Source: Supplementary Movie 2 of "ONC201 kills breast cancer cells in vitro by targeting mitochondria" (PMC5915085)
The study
The authors treat human breast and endometrial cancer cell lines with ONC201, a small molecule first described as an inducer of the death ligand TRAIL, and examine how the cells respond.

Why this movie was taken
It belongs to a set of three comparing MDA-MB231 triple-negative breast cancer cells given DMSO (control), ONC201 or GST-TRAIL. Here the treatment is ONC201 (5 µM in the methods; the caption text also says DMSO, apparently a copying error). The medium is RPMI with 10 mM galactose in place of glucose. Single-panel phase-contrast view, 40x objective, 37°C, 5% CO2; no fluorescent marker. The caption gives one image every 20 min for 20 h (the methods say every 30 min); the file has 59 frames. The caption gives a 50 µm scale bar, but none is seen in the frames checked.

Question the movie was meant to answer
What happens to the shape and surface of the cells over time during ONC201 treatment?

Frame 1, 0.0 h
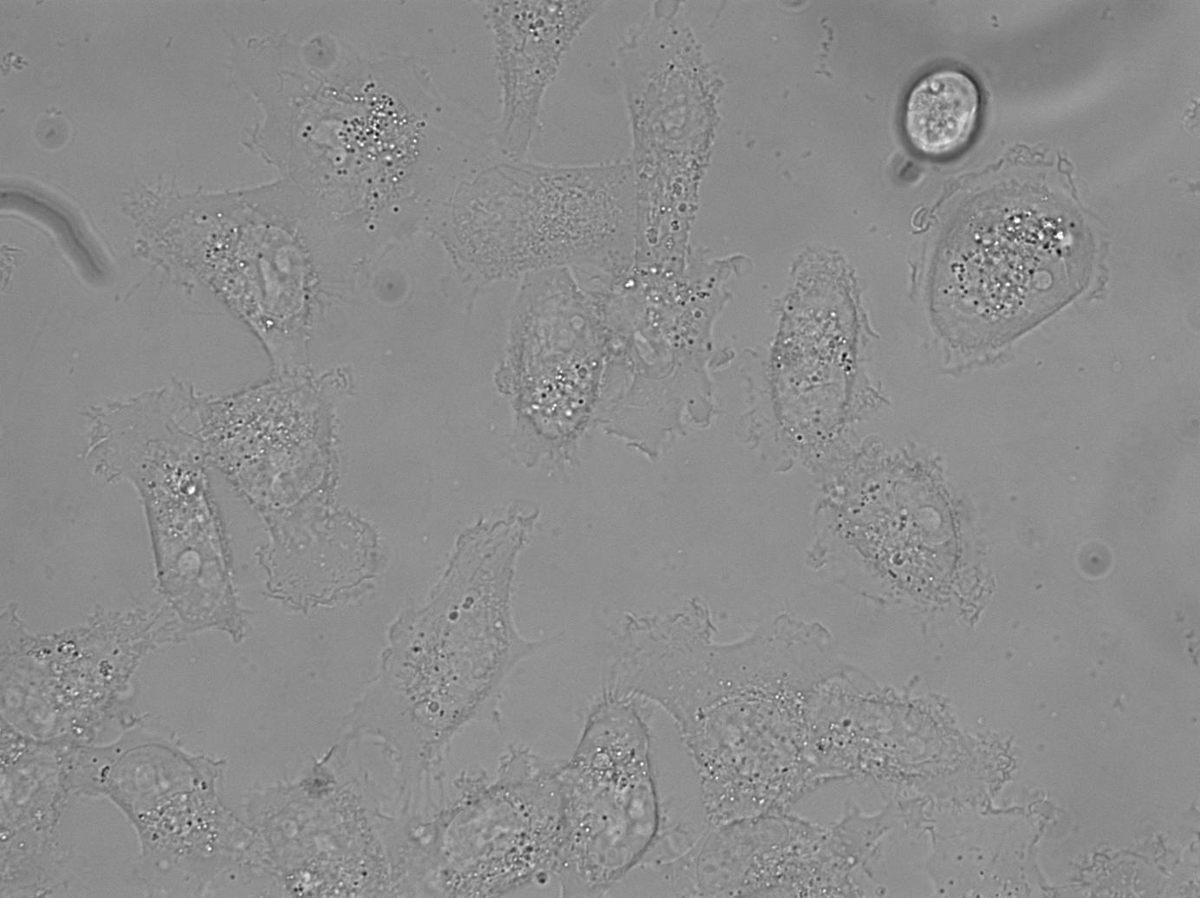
These are MDA-MB231 cells, a mesenchymal-like breast cancer line that crawls by pushing out actin-driven lamellipodia, gripping the substrate with adhesions and pulling the rear forward by myosin contraction. That work, like the ion pumping that holds cell volume steady, consumes ATP, and galactose pushes cells to make it largely by mitochondrial respiration (shown in HepG2 cells, PMC7679298). Other work shows that ONC201 activates the mitochondrial protease ClpP and impairs mitochondrial function in breast cancer cells (PMC9645232). Which treatment these cells received is doubtful, however. In one companion movie nearly every cell blebs, balloons and detaches between about 8 and 12 h, the change the caption assigns to ONC201; in the other, cells already bleb at the start, as TRAIL would predict. By elimination this field is most likely the DMSO control, so a change here cannot be credited to the drug.

At the first frame the population looks largely viable and well attached. Most cells are flat and polygonal or elongated, with thin, scalloped margins and curled folds that are probably membrane ruffles, and several touch their neighbours. Pale, smooth nuclei with nucleoli are visible in some cells, surrounded by granules that are probably lysosomes, lipid droplets and other vesicles; the large cell at the upper right is especially rich in them. Beside it, one cell has rounded up and become highly refractile, either for mitosis or because it is detaching or dying; a single frame cannot decide. No widespread blebbing or swelling is evident.

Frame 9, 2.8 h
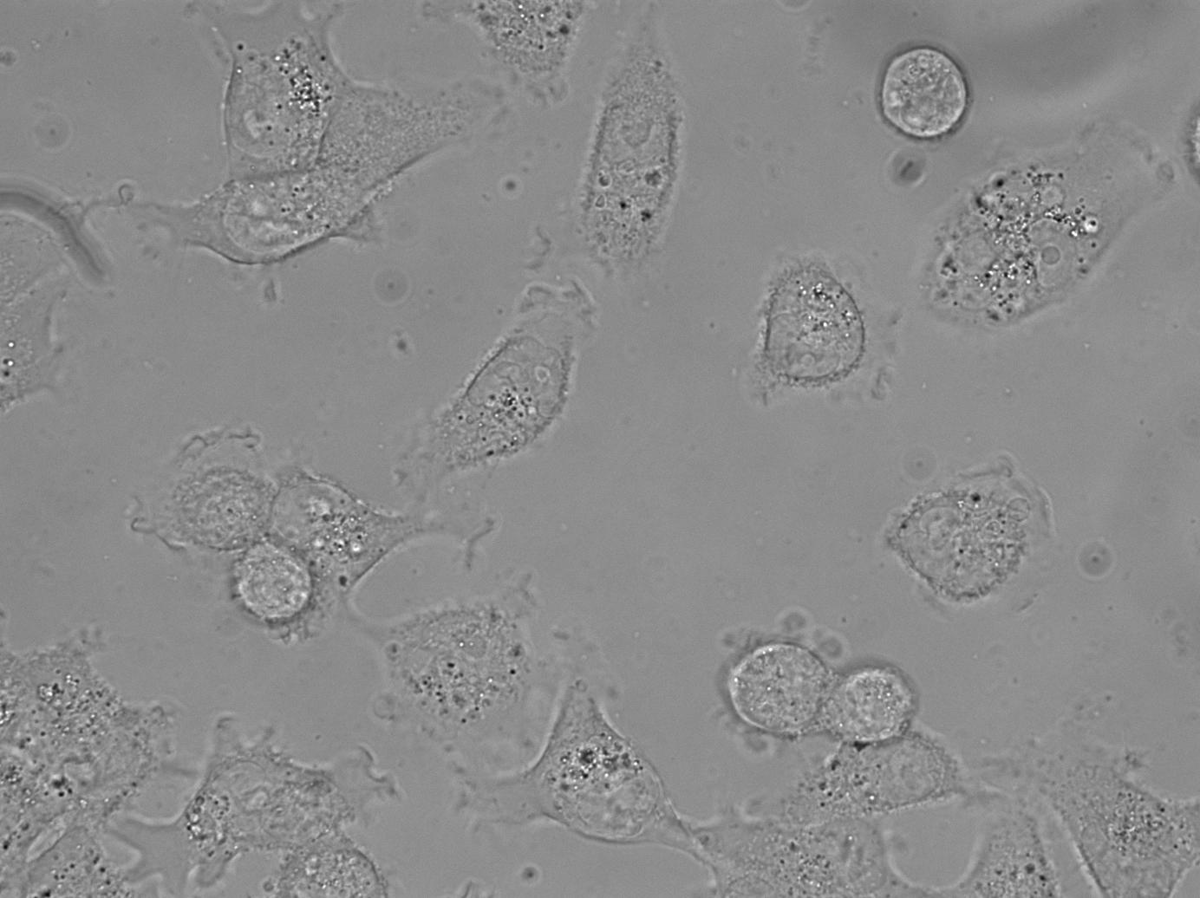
The population is still cycling and crawling, so its ATP supply supports demanding work. Two cells withdrew their margins, became smooth spheres and were followed by paired daughters within about an hour: one beside the left-hand group, the other above the lower right cluster. This fits mitotic rounding, in which cortical actomyosin tension and osmotic swelling lift the cell before cytokinesis. One left-hand daughter has probably respread already, while the lower right pair remains round with small surface blebs, which are common around mitotic exit and not by themselves apoptotic. A third cell, near the lower edge, also rounded and probably divided.

The refractile cell beside the granule-rich cell has stayed round without dividing, making normal mitosis less likely; arrest or poor attachment remains possible. Elsewhere, cells break contacts and repolarise, including the granule-rich cell, which extends a broad lamella. The isolated cell to its left has compacted, perhaps an early loss of spreading, but ordinary motility could explain it.

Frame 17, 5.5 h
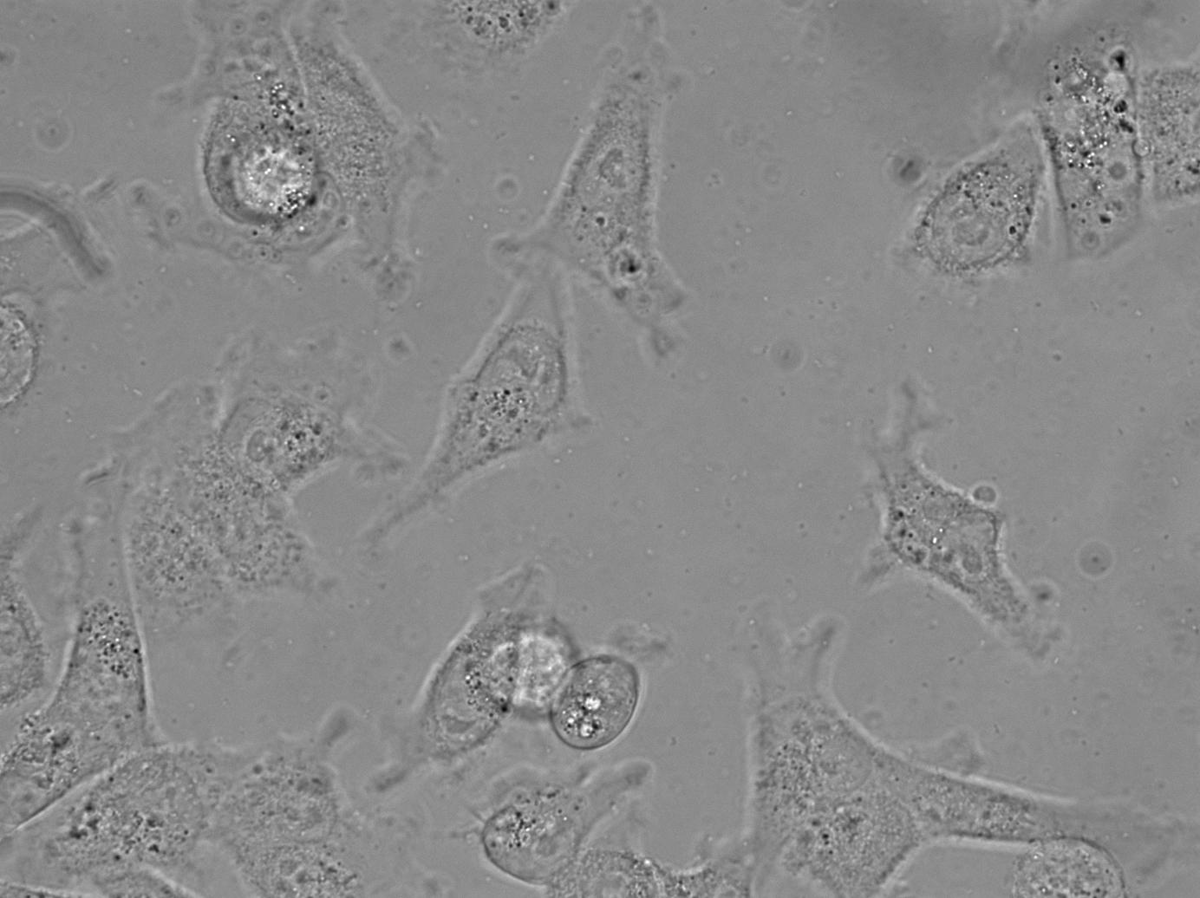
The cells still have enough ATP for mitosis and migration. In the upper-left group, one cell rounds by 3.8 h and a neighbour follows by 4.1 h. Paired spheres and then respreading cells fit two successive divisions, with one daughter probably still rounded over its neighbours at 5.5 h. Another cell, at lower centre, rounds by 4.5 h and is a pair by 5.2 h, its daughters not yet flat. The earlier left-hand and lower-right daughters have flattened, so their integrins and actin re-established adhesion and the blebs were transient.

The compacted isolated cell I suspected of early spreading loss was instead migrating: it repolarised and crawled to the granule-rich cell. The refractile sphere left the field after 3.1 h, favouring weak attachment, though its fate is unknown.

The isolated cell on the right traded its broad lamella for narrow arms around a thinner body, perhaps through reduced Rac-driven protrusion or adhesion loss, but ordinary polarisation is equally plausible. No death is evident.

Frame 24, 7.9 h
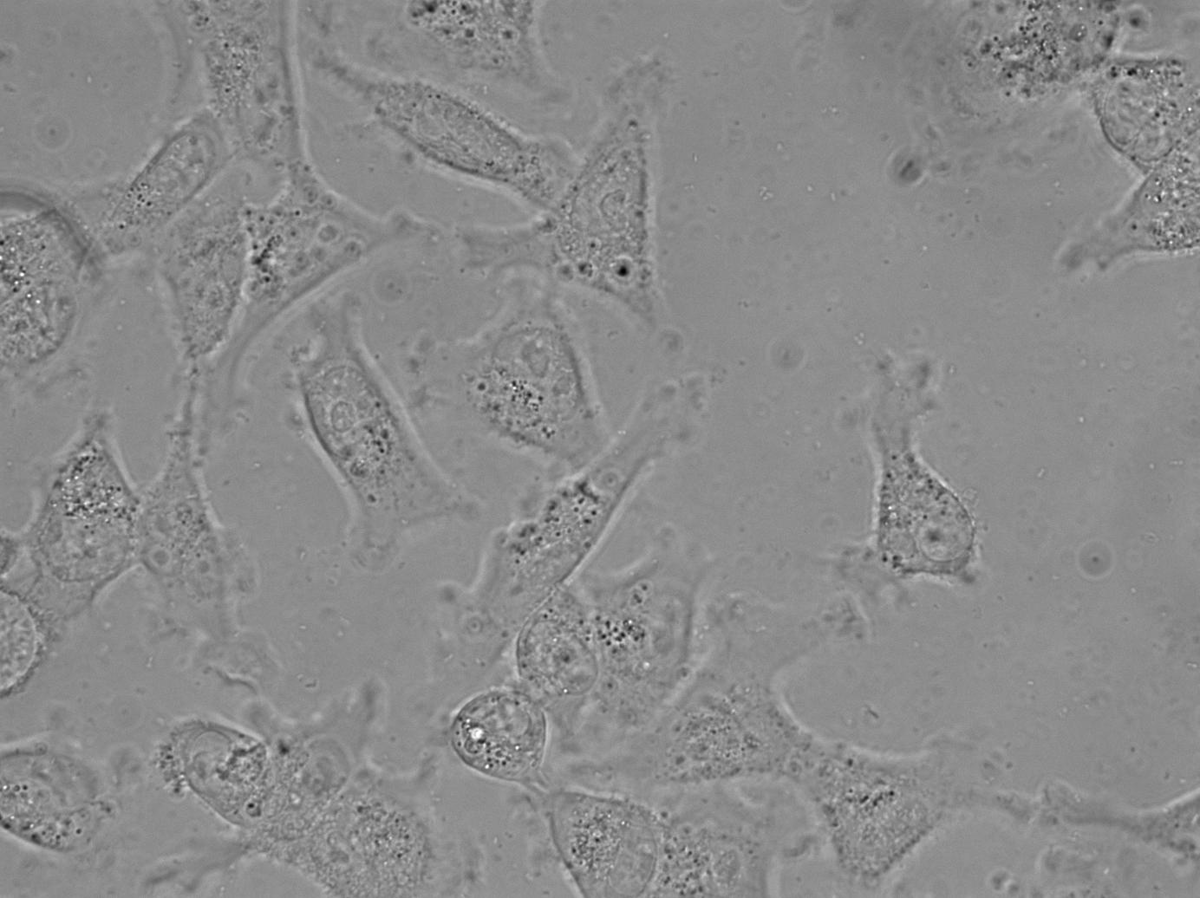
The cells still respread after division and crawl, so respiration, residual glycolysis or both must still supply enough ATP for actin turnover and adhesion. The upper-left daughter flattens between 5.9 and 6.9 h. The lower-centre daughters flatten by 6.2 h and pull apart by 7.2 h with a thin strand between them, then shorten into compact, rounded bodies side by side at 7.6 h. The strand is probably an uncut midbody bridge, though a retraction fibre could look the same; recoil along it or weak new adhesions could explain the re-rounding.

Spreading is quickly reversible: at upper centre, a broad, thin cell contracts into a spindle between 7.2 and 7.6 h, as rear or lateral retraction by myosin would produce. The isolated cell on the right keeps changing its arms yet hardly travels, weakly supporting poorer protrusion.

The granule-rich cell crawls toward the top edge with its neighbour and passes partly out of view by 6.6 h. Only its granular cytoplasm remains visible, slightly out of focus, so whether it has contracted or is still spread cannot be judged; no blebs show on the visible part.

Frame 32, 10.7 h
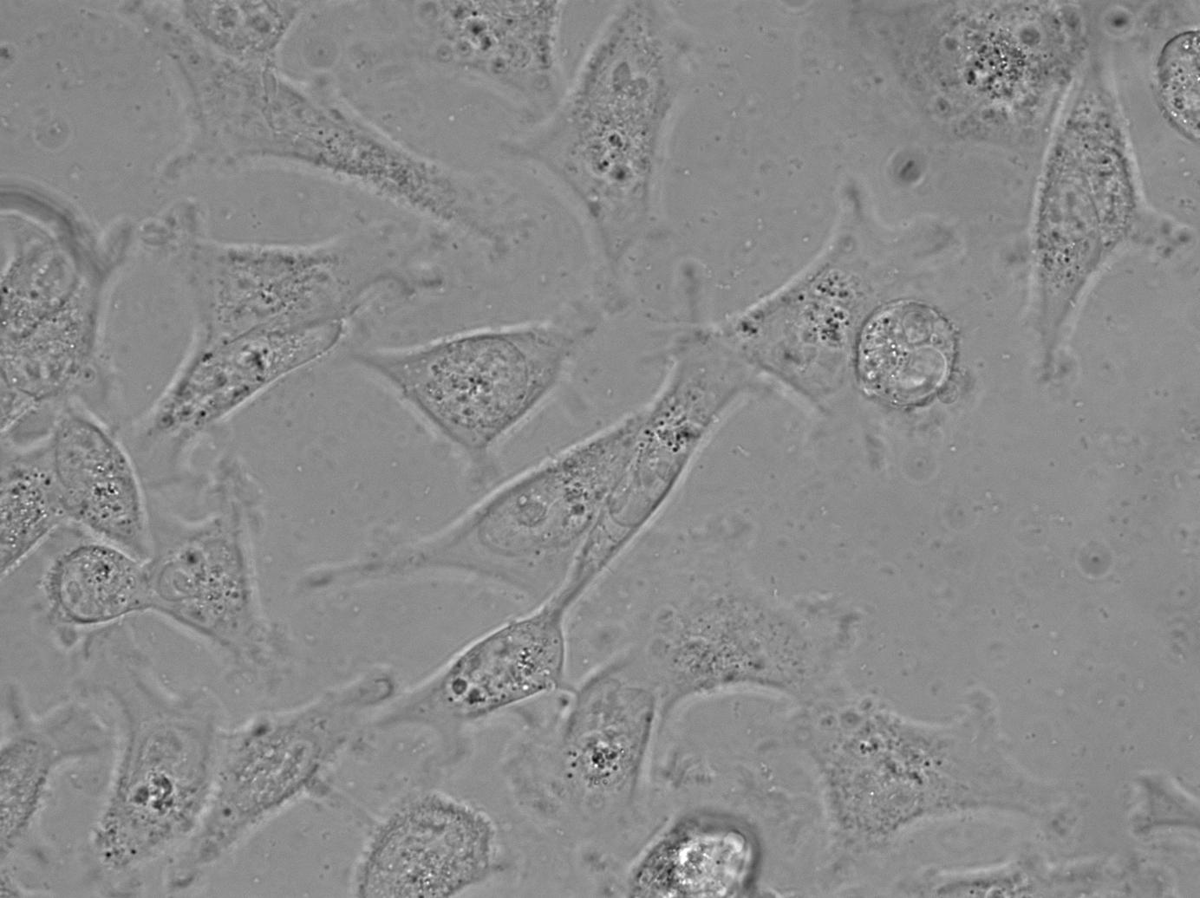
Individual cells now diverge: most still divide and crawl, but one is probably dying. At the lower edge, one of two touching cells puts out a cluster of large blebs by 9.0 h, rounds by 9.7 h and is a compact, very refractile body by 10.7 h, lying against its neighbour. Myosin-driven blebbing and water loss in apoptosis would fit, and a single early death is also common in untreated cultures, so it says little about any treatment.

The isolated right-hand cell bears a small bleb, then pulls in its arms and is a sphere from 9.3 h. It has not divided by 10.7 h and contains large round compartments, perhaps vacuoles or nuclei, so slow mitosis and detachment both remain open. A migrating, granule-bearing neighbour has reached it.

Elsewhere, a left-hand cell rounds by 9.0 h, is paired by 9.7 h and respreads, so ATP supply still supports division. The lower-centre daughter elongates again by 9.0 h, making its re-rounding transient. The granule-rich cell at the top edge comes back into view as a broad, flat sheet, so it is still attached.

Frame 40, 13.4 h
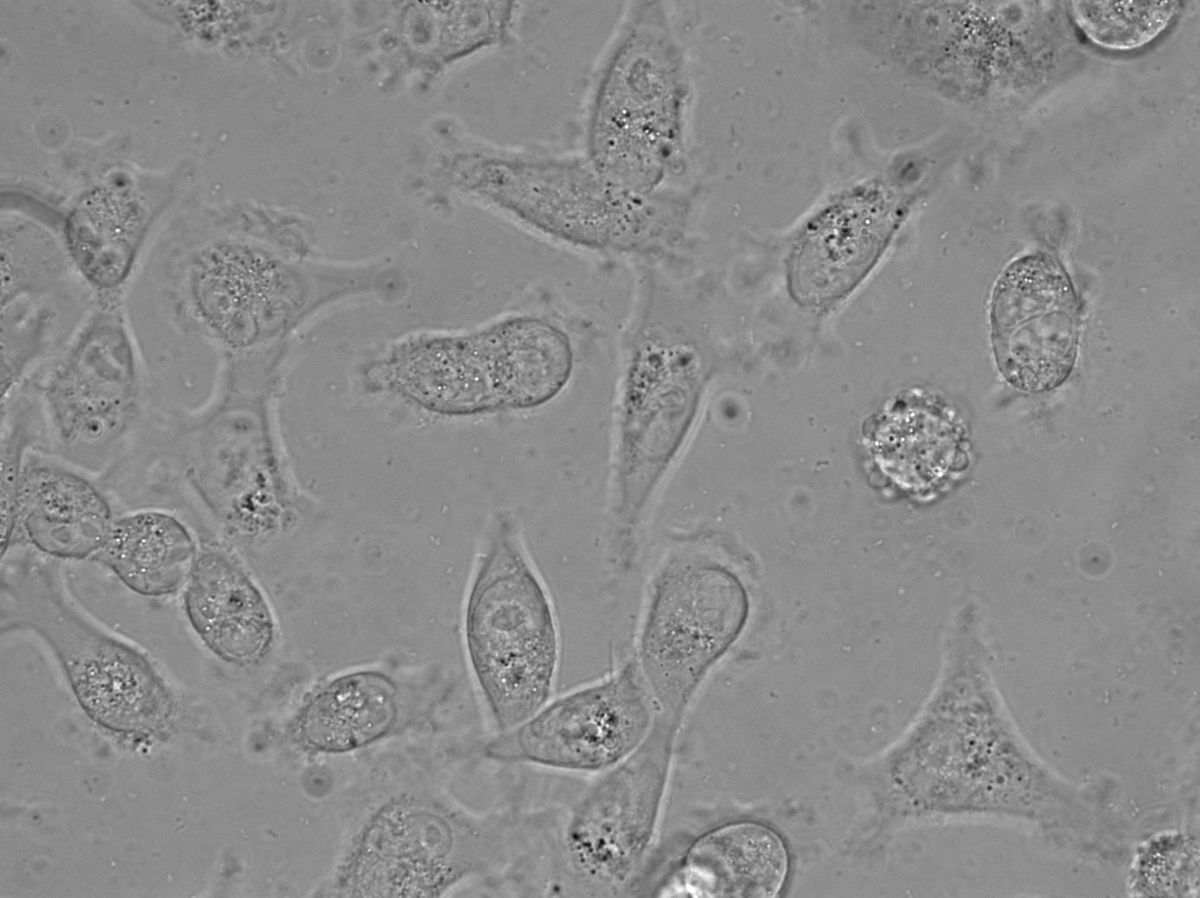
More interphase cells are now losing their spread shape, as if adhesion and protrusion no longer balance myosin contraction. The fan-shaped cell at lower centre narrows to a club with a small ruffled front from 12.1 h, the lower-left cells shorten with transient blebs, and the long right-hand cell collapses to an oval between 13.1 and 13.4 h. Falling ATP for actin turnover would fit, but motility changes or stress signalling could do the same; the triangular lower-right cell stays spread.

The isolated right-hand cell is probably dying, so slow mitosis is now less likely: after about four hours round, it becomes covered in blebs by 13.1 h without dividing. Caspase-driven, ROCK-dependent blebbing is plausible, though untested here.

The central cell can still divide: it rounds by 11.0 h and is paired by 12.1 h, but its daughters, blebbing at 13.1 h, have only partly respread. At the lower edge, the neighbour that touched the refractile body before it died has itself rounded, and the two lie pressed together from 12.4 h; the refractile body shows no recovery, so its death still looks likely.

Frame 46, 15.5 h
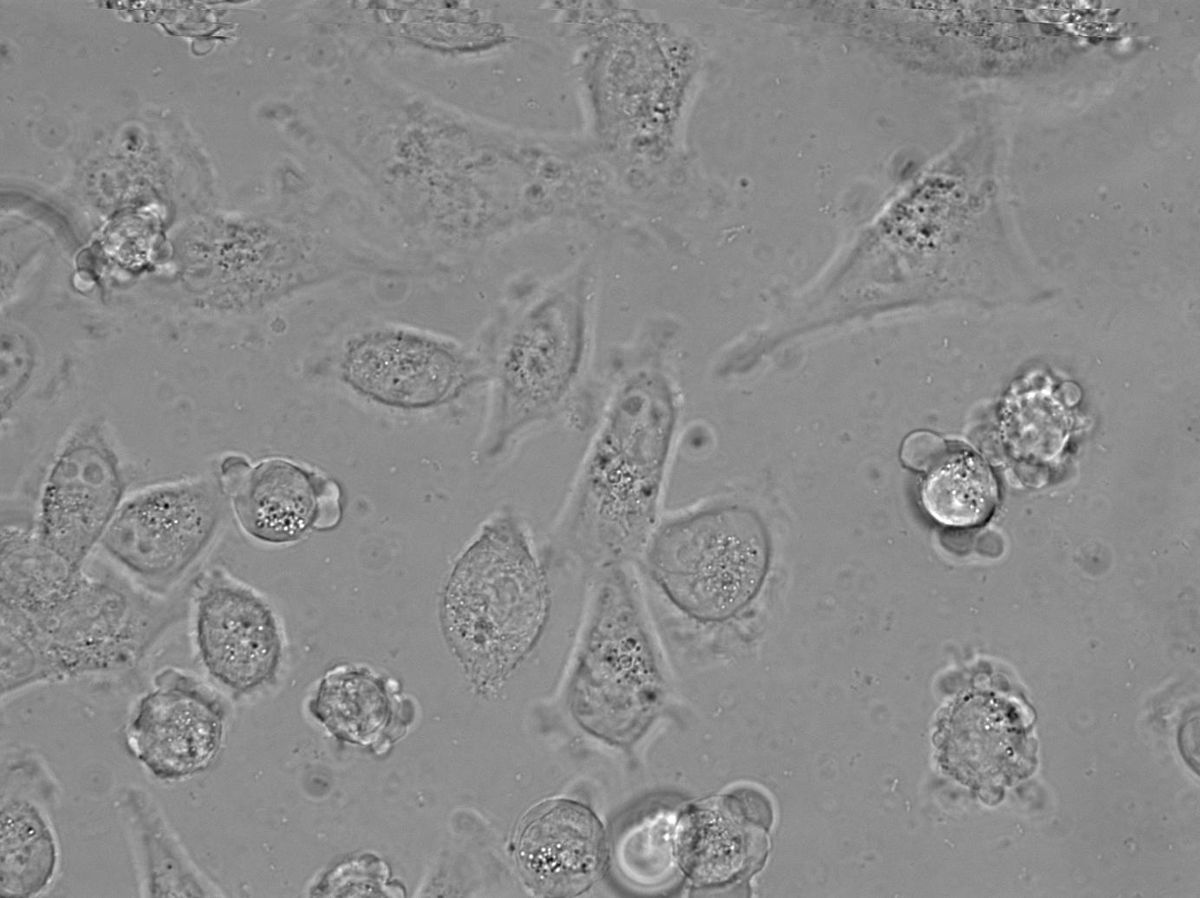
Cell death is now probably spreading through part of the population: several interphase cells round up and bleb without dividing, most within an hour. A lower-left cell is fringed by small blebs at 14.1 h and is a blebbing sphere by 14.8 h, a long left-hand cell rounds by 15.2 h and carries two clear lobes by 15.5 h, and the triangular cell loses its corners and blebs by 15.5 h. Adhesions are probably failing while myosin squeezes cytoplasm through a weakened cortex, as in apoptosis, although energy stress could contribute.

The isolated right-hand cell suggests a sequence: its many small blebs give way to a shrunken, refractile body by 15.2 h, then a few large, clear balloons by 15.5 h. Stalled blebs filling with fluid as ATP or membrane integrity fails could explain them.

The long right-hand cell's collapse at 13.4 h was reversible, as it re-elongated by 13.8 h before rounding at 15.2 h and blebbing. Other cells still work: the club-shaped cell becomes a smooth oval inside a thin, ruffled skirt without blebbing over its body, the central daughters separate and elongate, and the granule-bearing migrant that earlier touched the isolated cell spreads broadly at the upper right. Energy failure is therefore not uniform.

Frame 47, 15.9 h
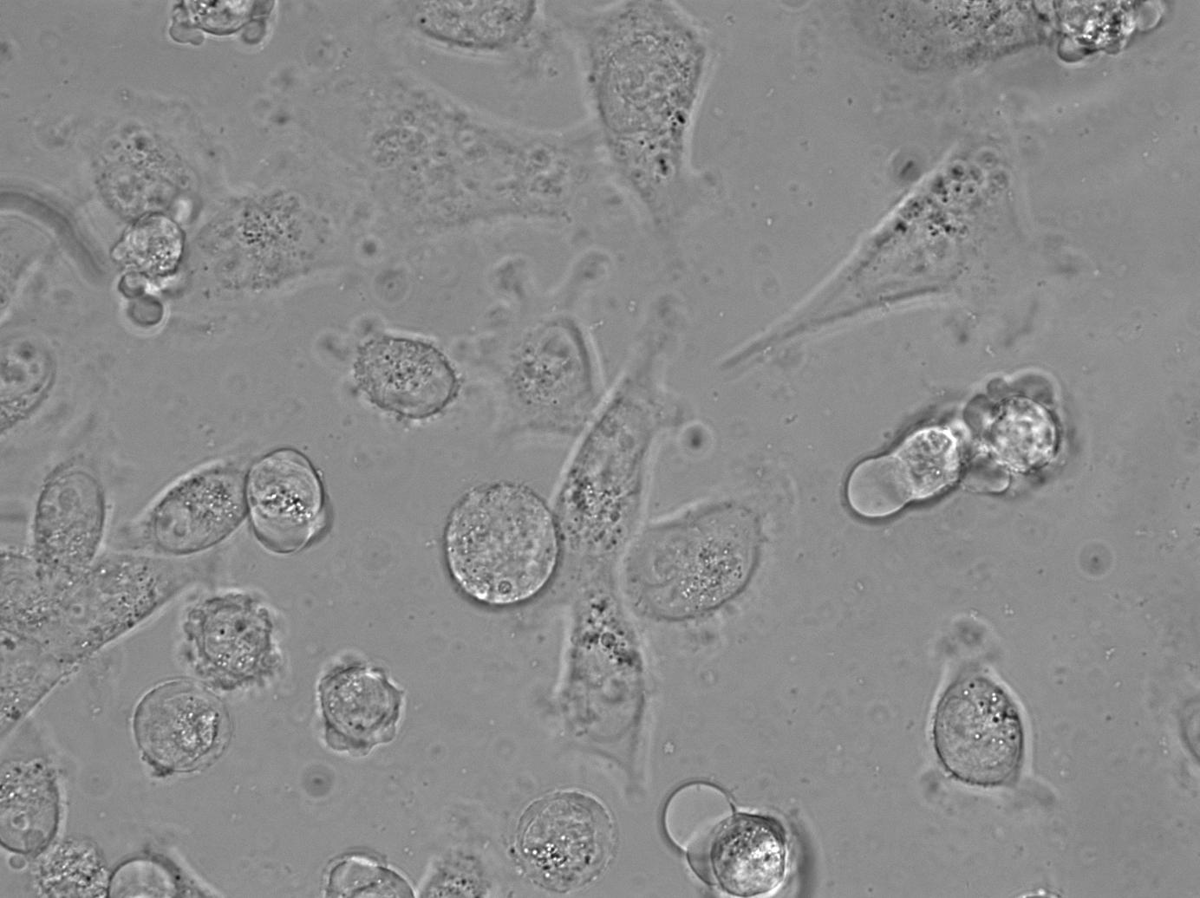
The blebbing cells now consolidate many small blebs into a few large, clear spaces. In the isolated right-hand cell, several clear lobes have given way to one smooth, organelle-poor balloon nearly as wide as the shrunken cell body, and its neighbour also carries large clear lobes. A refractile lower-edge cell bears a still larger, thin-walled balloon, and the left-hand cell's two lobes now wrap around its shrunken body. Membrane has probably separated from the actin cortex and filled with fluid faster than actomyosin can retract it. ATP loss, ion imbalance or membrane damage could cause this, including late in apoptosis; phase contrast cannot tell whether the membrane has ruptured.

A smooth outline need not mean repair: a lower-left cell loses its blebs, but a clear rim now separates its granular contents from the membrane, while its neighbour becomes bumpy. The triangular cell does differ, becoming a smooth oval with thin attachments and no clear rim, so my reading of its blebbing as likely death was premature. The pointed central cell rounds into a smooth sphere, compatible with mitosis or detachment. Several neighbours remain spread, so failure is still uneven.

